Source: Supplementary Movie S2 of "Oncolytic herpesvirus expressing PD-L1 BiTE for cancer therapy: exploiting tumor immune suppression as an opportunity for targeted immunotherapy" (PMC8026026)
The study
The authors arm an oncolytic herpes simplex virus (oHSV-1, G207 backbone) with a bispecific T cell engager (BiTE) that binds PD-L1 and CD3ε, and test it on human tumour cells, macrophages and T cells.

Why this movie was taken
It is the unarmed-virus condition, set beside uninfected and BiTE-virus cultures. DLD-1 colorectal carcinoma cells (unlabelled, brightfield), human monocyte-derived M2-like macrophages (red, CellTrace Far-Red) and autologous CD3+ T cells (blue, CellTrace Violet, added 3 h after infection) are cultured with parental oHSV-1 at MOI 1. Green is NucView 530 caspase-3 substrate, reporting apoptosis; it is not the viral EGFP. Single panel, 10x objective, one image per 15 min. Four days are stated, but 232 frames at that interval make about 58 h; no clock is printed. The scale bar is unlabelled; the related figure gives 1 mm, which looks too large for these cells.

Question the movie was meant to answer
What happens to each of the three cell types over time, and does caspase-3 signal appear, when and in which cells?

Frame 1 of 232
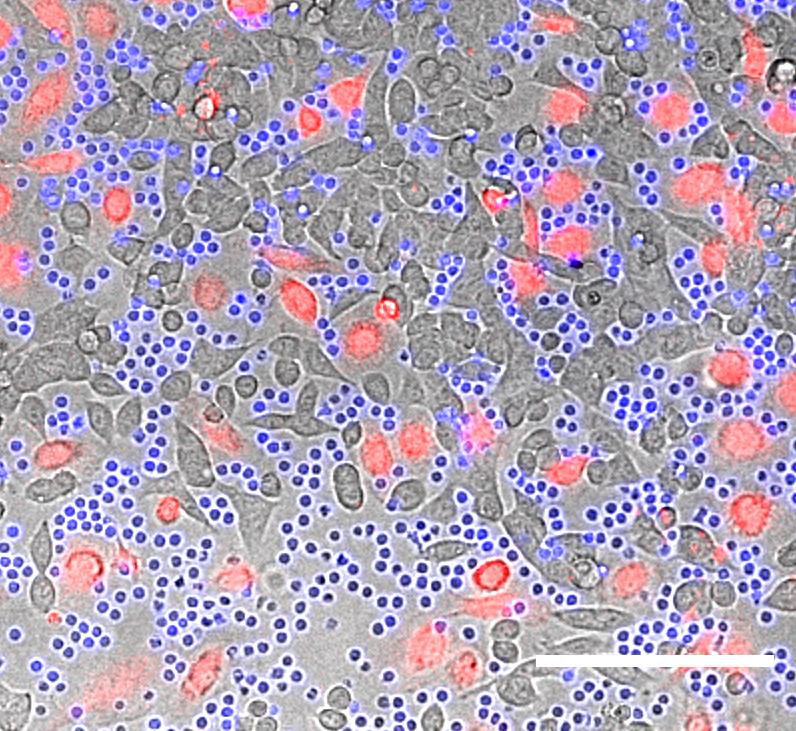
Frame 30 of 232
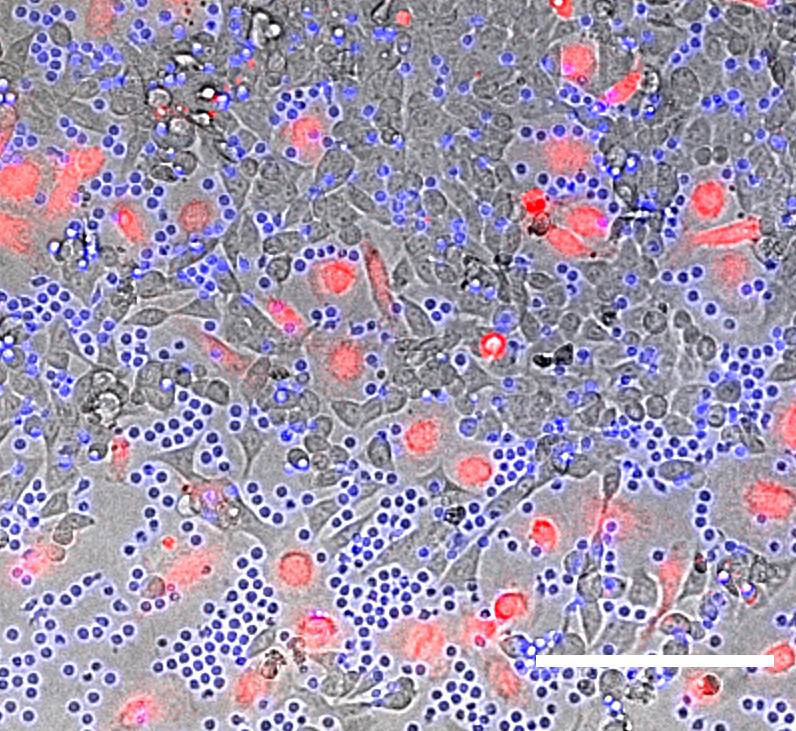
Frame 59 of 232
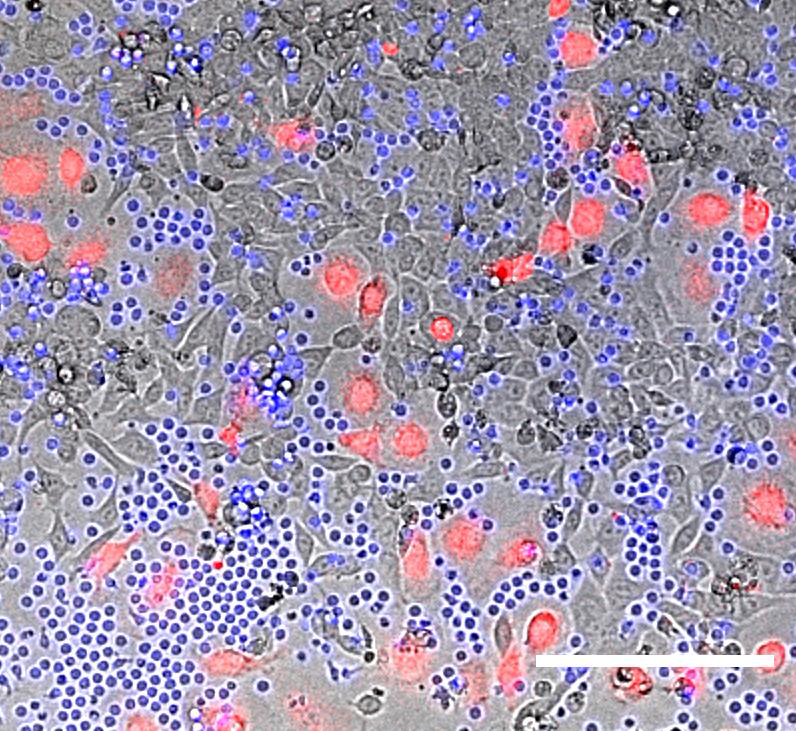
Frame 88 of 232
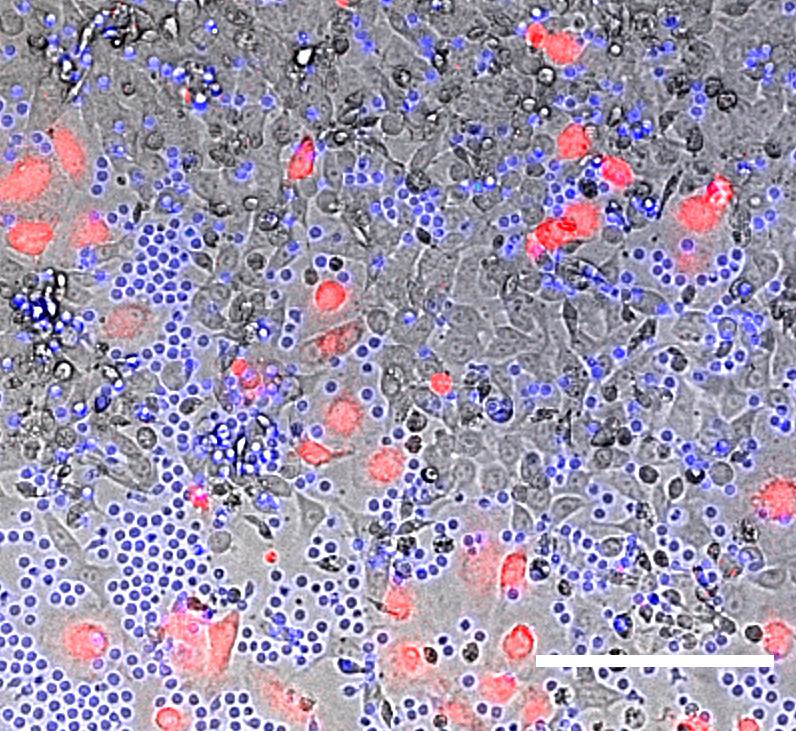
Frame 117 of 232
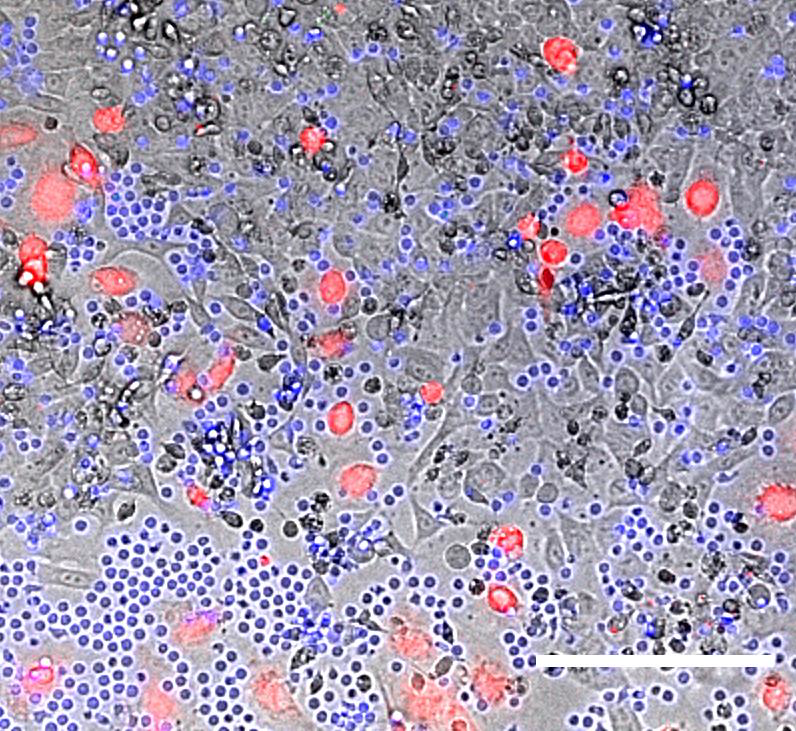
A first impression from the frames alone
Spread macrophages may hold open tumour-free niches where T cells pool, and one niche seems to close when its macrophage is lost. Seen: T cells sit as evenly spaced, round cells on or beside the thin margin of a broad, faintly Far-Red macrophage, especially in frames 53-67 and 119-133, while tumour cells stop at its border. The faint macrophage can no longer be made out by frame 139, and the nearby T cells then lie scattered among tumour cells instead of in a ring. At the right edge, a sharp-edged hole containing T cells lasts to the end beside a smooth macrophage. Inference: a macrophage footprint may physically exclude tumour cells and so decide where T cells collect, without antigen recognition. T cells may equally settle in any gap, and macrophages may simply occupy gaps that already exist.

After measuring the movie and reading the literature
Macrophages may keep T cell pockets open
In one uninfected culture, every outlined T cell pocket picked by eye at two time points in the closing cancer cell layer (9 of 9 and 7 of 7) lay beside a macrophage, but in the virus-treated culture T cells also pooled without macrophages, and whether the macrophage keeps the pocket open was not tested.

What was not tested comes first. No marker shows the macrophage edge, no macrophage was removed, gaps were not scored blind, and Supplementary Figure 15 was not opened. My tool calls are used up, so these stay open.

The first reader saw T cells pooled round one faint, spread macrophage in the virus-only culture, and a pool that seemed to close when it was lost. The macrophage, its T cells and the sharp tumour border are plain at frames 40-133. At frames 135-140 the macrophage condenses and gap T cells fall from 20-30 to 10-12, then recover to 14-21. The order of events is not resolved. The right-edge hole is real, but a smooth macrophage stood there with few T cells until frame 166.

In this movie the general claim fails. The largest pool lies on bare plastic, packed T cells beat chance proximity to macrophages in 0 of 15 frames, and about 12 T cells stay packed for some 25 frames without a macrophage. Open ground is enough for T cells to pool.

The uninfected movie supports a narrower claim. Its tumour layer closes, and packed T cells become nearer macrophages than chance in 8 of 8 frames from 37 to 100. Outlined islands lay beside a macrophage in 9 of 9 cases at frame 45 and 7 of 7 at frame 75, against 33-43% of random points. By eye, gaps without macrophages closed by about frames 22-43, and about five macrophage islands were present at frame 120. But this is one field, picking was not blind, a second segmentation did not confirm it (2 of 14 frames), 19-43% of packed T cells were away from macrophages, and several macrophages lost their island while still present.

One crawling macrophage is suggestive. An outlined island appeared round it after two arrivals; after its one departure the outline vanished and the T cells stayed, then thinned. That fits T cells following open ground rather than the macrophage. Yet T cells were already as many at the first arrival site before it came, and the start site did not empty when it left.

The source paper uses the movies for killing; Figure 6D happens to show an island without remark. The nearest opened paper describes macrophages trapping T cells in stroma, not holding ground open. The pattern occurs without virus, so virus is not required. Cause and mechanism remain untested.

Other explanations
1. T cells settle in any tumour-free gap and macrophages merely sit in gaps (0.28 as the whole account). For: open-plastic pool and 0 of 15 S2 frames with association; an S2 group with no core; T cells already at the first S1 arrival site. Against: by eye macrophage-free S1 gaps go sooner, and an outline appears where the one followed macrophage arrives.
2. Macrophages hold or attract T cells by adhesion, chemokine or recognition (0.14). For: T cells round the returning S1 macrophage rise to 26. Against: in the one departure, T cells stayed behind. No marker or blocking test.
3. Killing or eating of neighbouring tumour cells clears the hole (0.05). Against: by eye little or no green while S1 islands persist; not measured.
4. Artefact of display, focus or splice (0.03). No repeated frames in four movies; drift and focus change are real but do not make outlined islands.

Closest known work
Nearest opened: PMC6640155 (review, passages read). Same: tumour macrophages contact T cells and trap them in stroma away from tumour cells; depleting macrophages frees them. Differs: tissue, with contact and chemokines; no macrophage ground in a closing tumour layer. Left as new: outlined T cell pockets beside macrophages in a closing flat layer, and one pocket that seemed to follow a crawling macrophage.
Not opened (search listing only): PMC11718817, macrophage-T cell interaction and T cell motility in pancreatic spheroids; PMC13469578, spontaneous holes in monolayers, no macrophages.
PMC8026026 (source, opened in part): holds the images, does not describe this in what I read.

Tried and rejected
A second, halo-based pool segmentation went mostly against the claim: pools touching a macrophage exceeded the null (p 0.05 or less) in 2 of 14 frames of S1, 5 of 16 of S2 and 0 of 5 of S4. Its overlay merged T cells lying on tumour cells into pools, so I give it little weight, but it did not confirm. The first segmentation is therefore the only automatic support. Texture measure for smooth ground in S2: 0 px in nearly every frame, failed. Fixed-place counts for the crawling macrophage: no gain at the first arrival site, no loss at the start site. S3 and S4: 3 of 4 early frames null in each. Duplicate frames: none. S1 islands were listed after I had seen the colour frames.

